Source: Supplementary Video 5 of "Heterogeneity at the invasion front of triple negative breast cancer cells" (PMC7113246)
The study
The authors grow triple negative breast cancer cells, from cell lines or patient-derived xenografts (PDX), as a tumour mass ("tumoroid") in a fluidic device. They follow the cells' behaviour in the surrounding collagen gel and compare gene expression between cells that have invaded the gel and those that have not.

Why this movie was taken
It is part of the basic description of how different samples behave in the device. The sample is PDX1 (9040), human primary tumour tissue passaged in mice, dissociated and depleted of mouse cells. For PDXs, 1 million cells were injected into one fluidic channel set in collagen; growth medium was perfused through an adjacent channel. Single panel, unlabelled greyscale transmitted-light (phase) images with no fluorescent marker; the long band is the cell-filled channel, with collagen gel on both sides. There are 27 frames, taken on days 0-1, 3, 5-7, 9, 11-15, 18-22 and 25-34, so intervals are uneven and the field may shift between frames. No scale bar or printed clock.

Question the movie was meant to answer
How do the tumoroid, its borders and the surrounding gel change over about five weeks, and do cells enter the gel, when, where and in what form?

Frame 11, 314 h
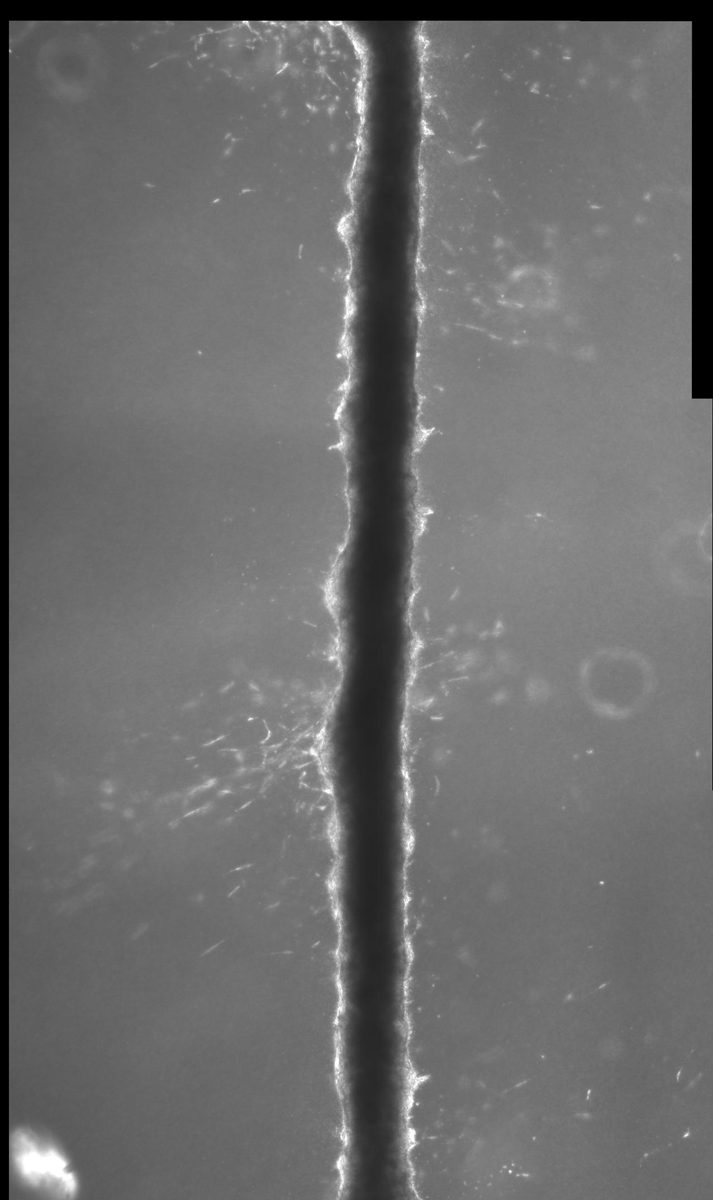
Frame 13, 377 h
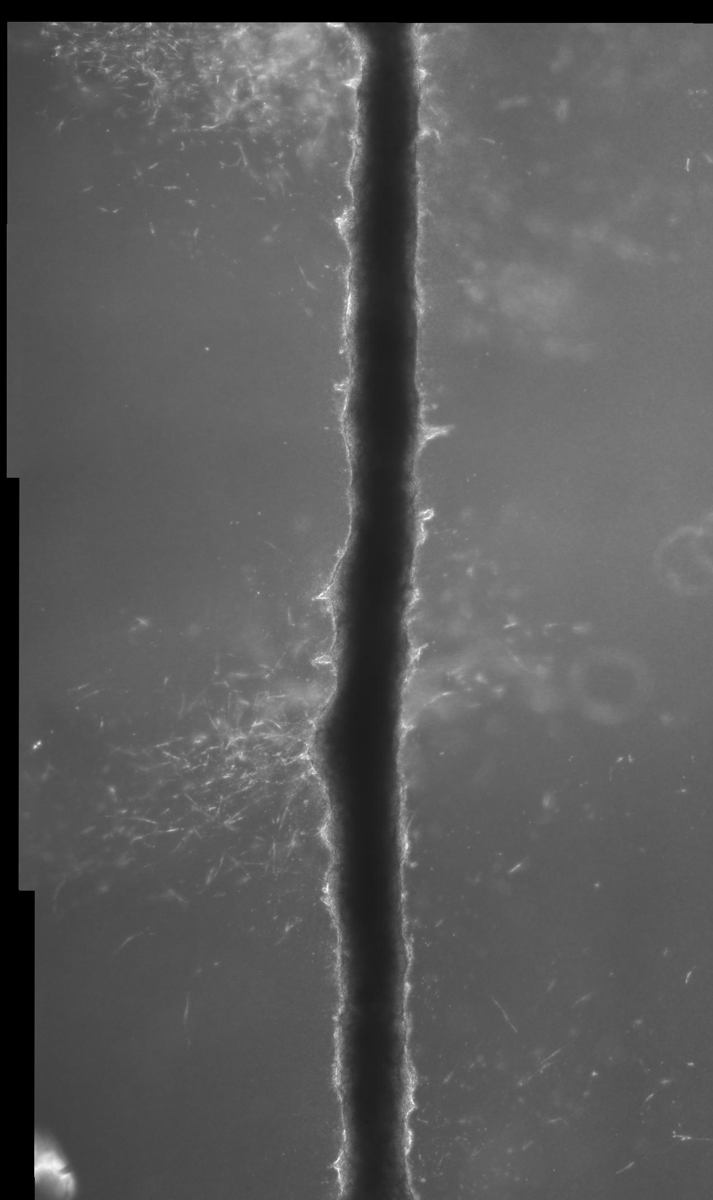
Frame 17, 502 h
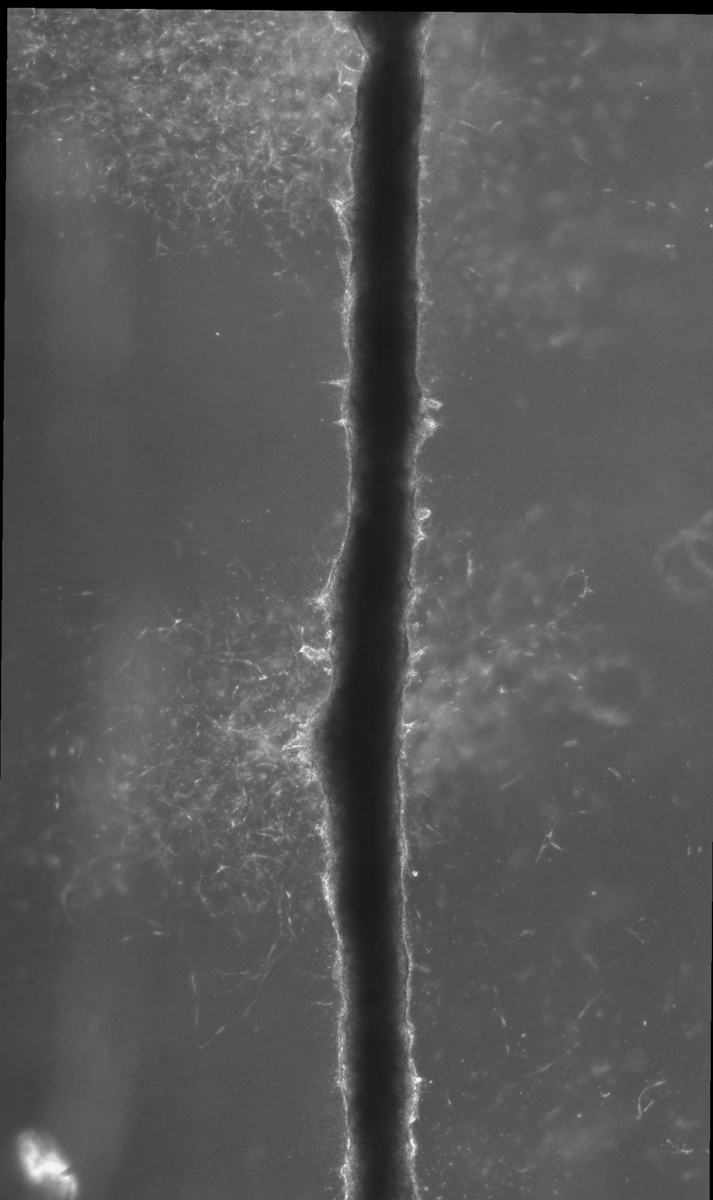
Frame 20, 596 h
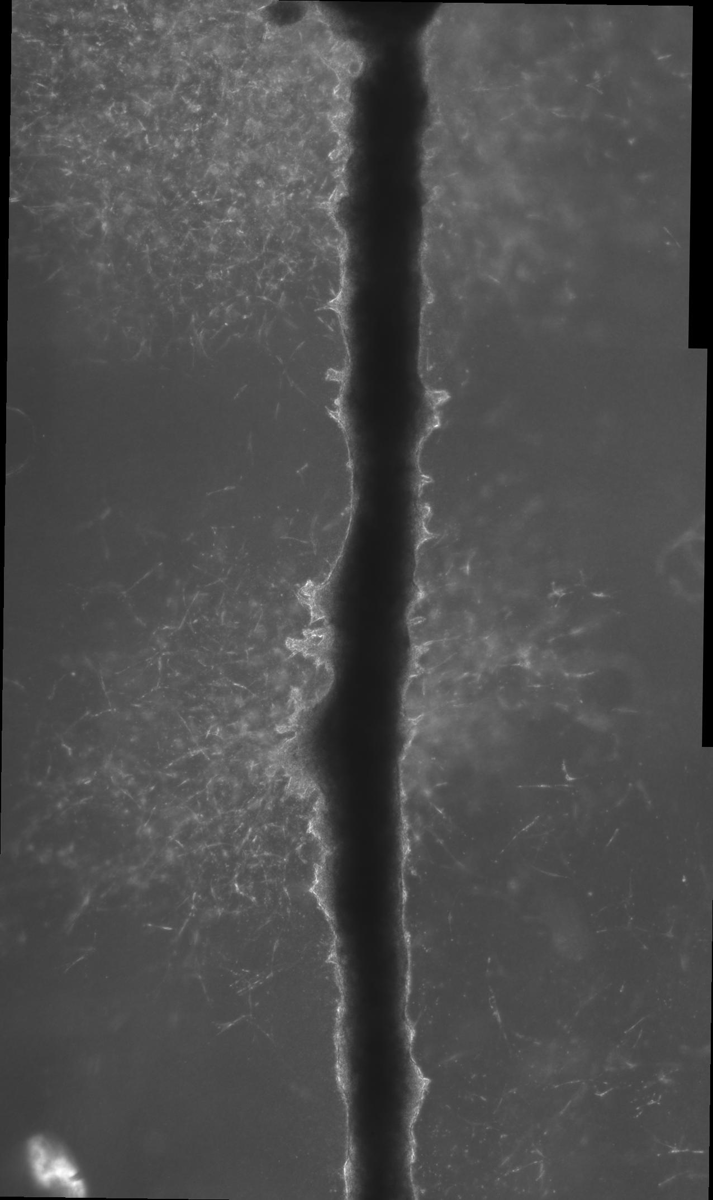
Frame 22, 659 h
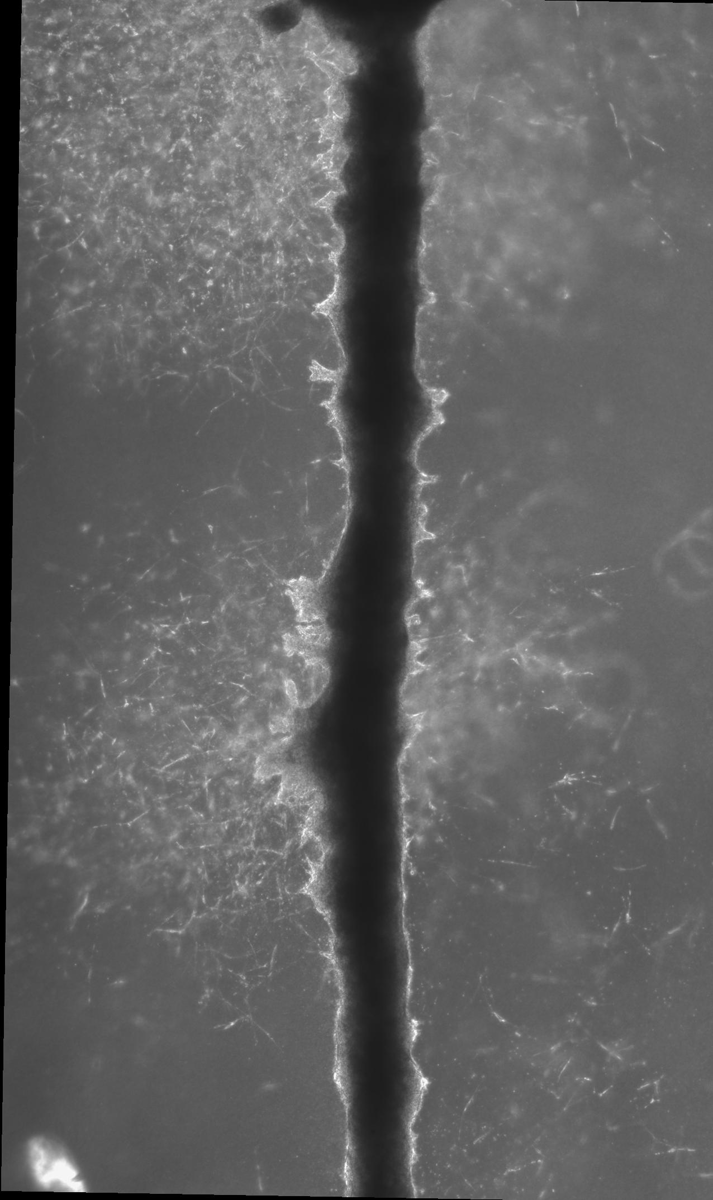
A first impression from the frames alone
The two main invasion zones face each other across the mass. Seen: dense invasion at the upper level occurs on both sides of the channel. The lower-middle fan also has a dense partner across the mass at nearly the same level. Both walls are quiet between these levels. The notes treat the sites one by one. Inference: matching positions in two separate gel walls argue against independent gel flaws. They point to something shared at that level of the mass, such as an invasive clone, a local patch of cell types, secreted factors or a hypoxic segment, or to a supply pattern along the channel. There are only two pairs, and the lower partner is offset slightly upward, so chance is possible.

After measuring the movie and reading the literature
Facing invasion zones only loosely line up
In one device, breast cancer cells leave a long tumour mass in a few patches on each side, but patches on opposite sides start at different levels and their later rough alignment is no closer than chance would readily give.

A patient-derived tumour mass packed in a collagen channel releases cells in patches. The first reader saw two pairs of facing patches and inferred something shared at those levels of the mass. The deciding tests, replicate devices and clone labels, cannot be run on this movie.

The patches are real. Texture beside each wall shows two left and three right fields and a common quiet stretch at y 360-500 until about frame 19. But 0 of 2 pairs start level. The upper left field enters from the widened channel mouth at the image edge, while the upper right one begins as a separate cluster whose peak lies at least 230 px lower; they overlap later because the left field spreads. The lower left fan starts at frames 6-7 near y=786, its partner at frames 8-9 near y=665-685, about one original channel width away. The third right field faces empty gel in frames 6-12.

Left and right profiles are uncorrelated early and positively correlated later (up to 0.70), yet 0 of 24 frames beat circular shifts and 1 of 24 beats reflected shifts, uncorrected. Changing distance band and scaling gives 0 of 54. Randomly placed right fields do as well in 47% of draws for the lower pair, 50% for the upper and 19% for both. The method recognises one field across days, but a copy displaced by 60 px would score p=0.106. Coupling is therefore not demonstrated, and not disproved. Against my reading stand the shared quiet stretch (lowest p 0.054) and the persistently positive late correlations.

PDX2, the only other patchy movie, shows no significant match (0 of 8 frames), although its same-side profiles are stable (6 of 6). The four cell-line movies have no discrete zones.

The argument against gel flaws rests on a false premise: Fig. 1A shows one round channel in one continuous gel, so one soft plane could appear on both sides. A straight plane through the lower pair was tested and not supported.

I favour separate escape sites that widen and overlap (55%), over geometry (25%), shared biology (12%) and supply (8%). All mechanisms are untested.

The paper reports distances; Supp. Fig. 1 shows the lower fan on both sides uncommented, and Figs 2 and 3 do not show this sample. Two-sided and non-uniform invasion are known. What is new is descriptive, for one device.

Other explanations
(1) Gel or channel geometry spanning both sides, about 25%. Fig. 1A shows one round channel in one continuous gel, so 'two separate gel walls' is a false premise: a soft or fibre-aligned plane, or cells leaving by the roof or floor, would show on both sides. FOR: upper fields sit near the widened mouth; fibre direction can bias invasion (PMC8887745). AGAINST: the one test run, collinear axes through the lower pair, did not support it (slopes opposite in sign, wide intervals, 34-64 left and 10-20 right spots). Missing: fibre imaging, a z-stack.
(2) Shared biology at that level (clone, cell mix, secreted factor, hypoxia), about 12%. FOR: shared quiet stretch, lower pair. AGAINST: offset onsets, unpaired field. Missing: clone labels, oxygen or factor readout, segment expression; none can be run here.
(3) Supply or pressure pattern along the channel, about 8%. FOR: pressure alters where and how often cells invade (PMC3445465). AGAINST: medium runs in one parallel side channel. Missing: a flow map.
(4) Tile seams or focus: can bias density, above all in the blurred upper right field, but single cells are resolved in the fields, so not their cause.

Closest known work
PMC5589910 (opened, passages), nearest: same device type with prostate lines. Same: invasion on both sides of the mass. Different: compares maximum distance on the two sides, greater away from the perfused channel and attributed to pressure; the passages read do not match positions along the mass.
PMC3445465 (opened, passages): collagen-embedded MDA-MB-231 aggregates. Same: invasion non-uniform along the aggregate, enriched near the tip, pressure-dependent. Different: no left/right pairing in the passages read.
PMC8887745 (opened, passages): spheroids invade mainly along radially oriented fibres. Supports gel geometry as a rival; different geometry.
PMC7113246 (source, opened): shows the fan on both sides without comment.
Left as new: only a descriptive record of loosely facing patches in one device, with no demonstrated coupling.

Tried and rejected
Correlation against circular and reflected shifts: 0 and 1 of 24 frames below 0.05. Other distance bands and scaling: 0 of 54. Random zone placement: p 0.19-0.50. Quiet-row overlap: lowest 0.054. Collinear plane through the lower pair: not supported. Day-0 bubbles or rings as seeds: rings lie near the upper-left onset and lower-right group, but the far upper-left ring has no early cluster and no day-0 bubble is seen at the upper-right cluster; not measured further. Seams and focus as cause of the fields: rejected by eye.

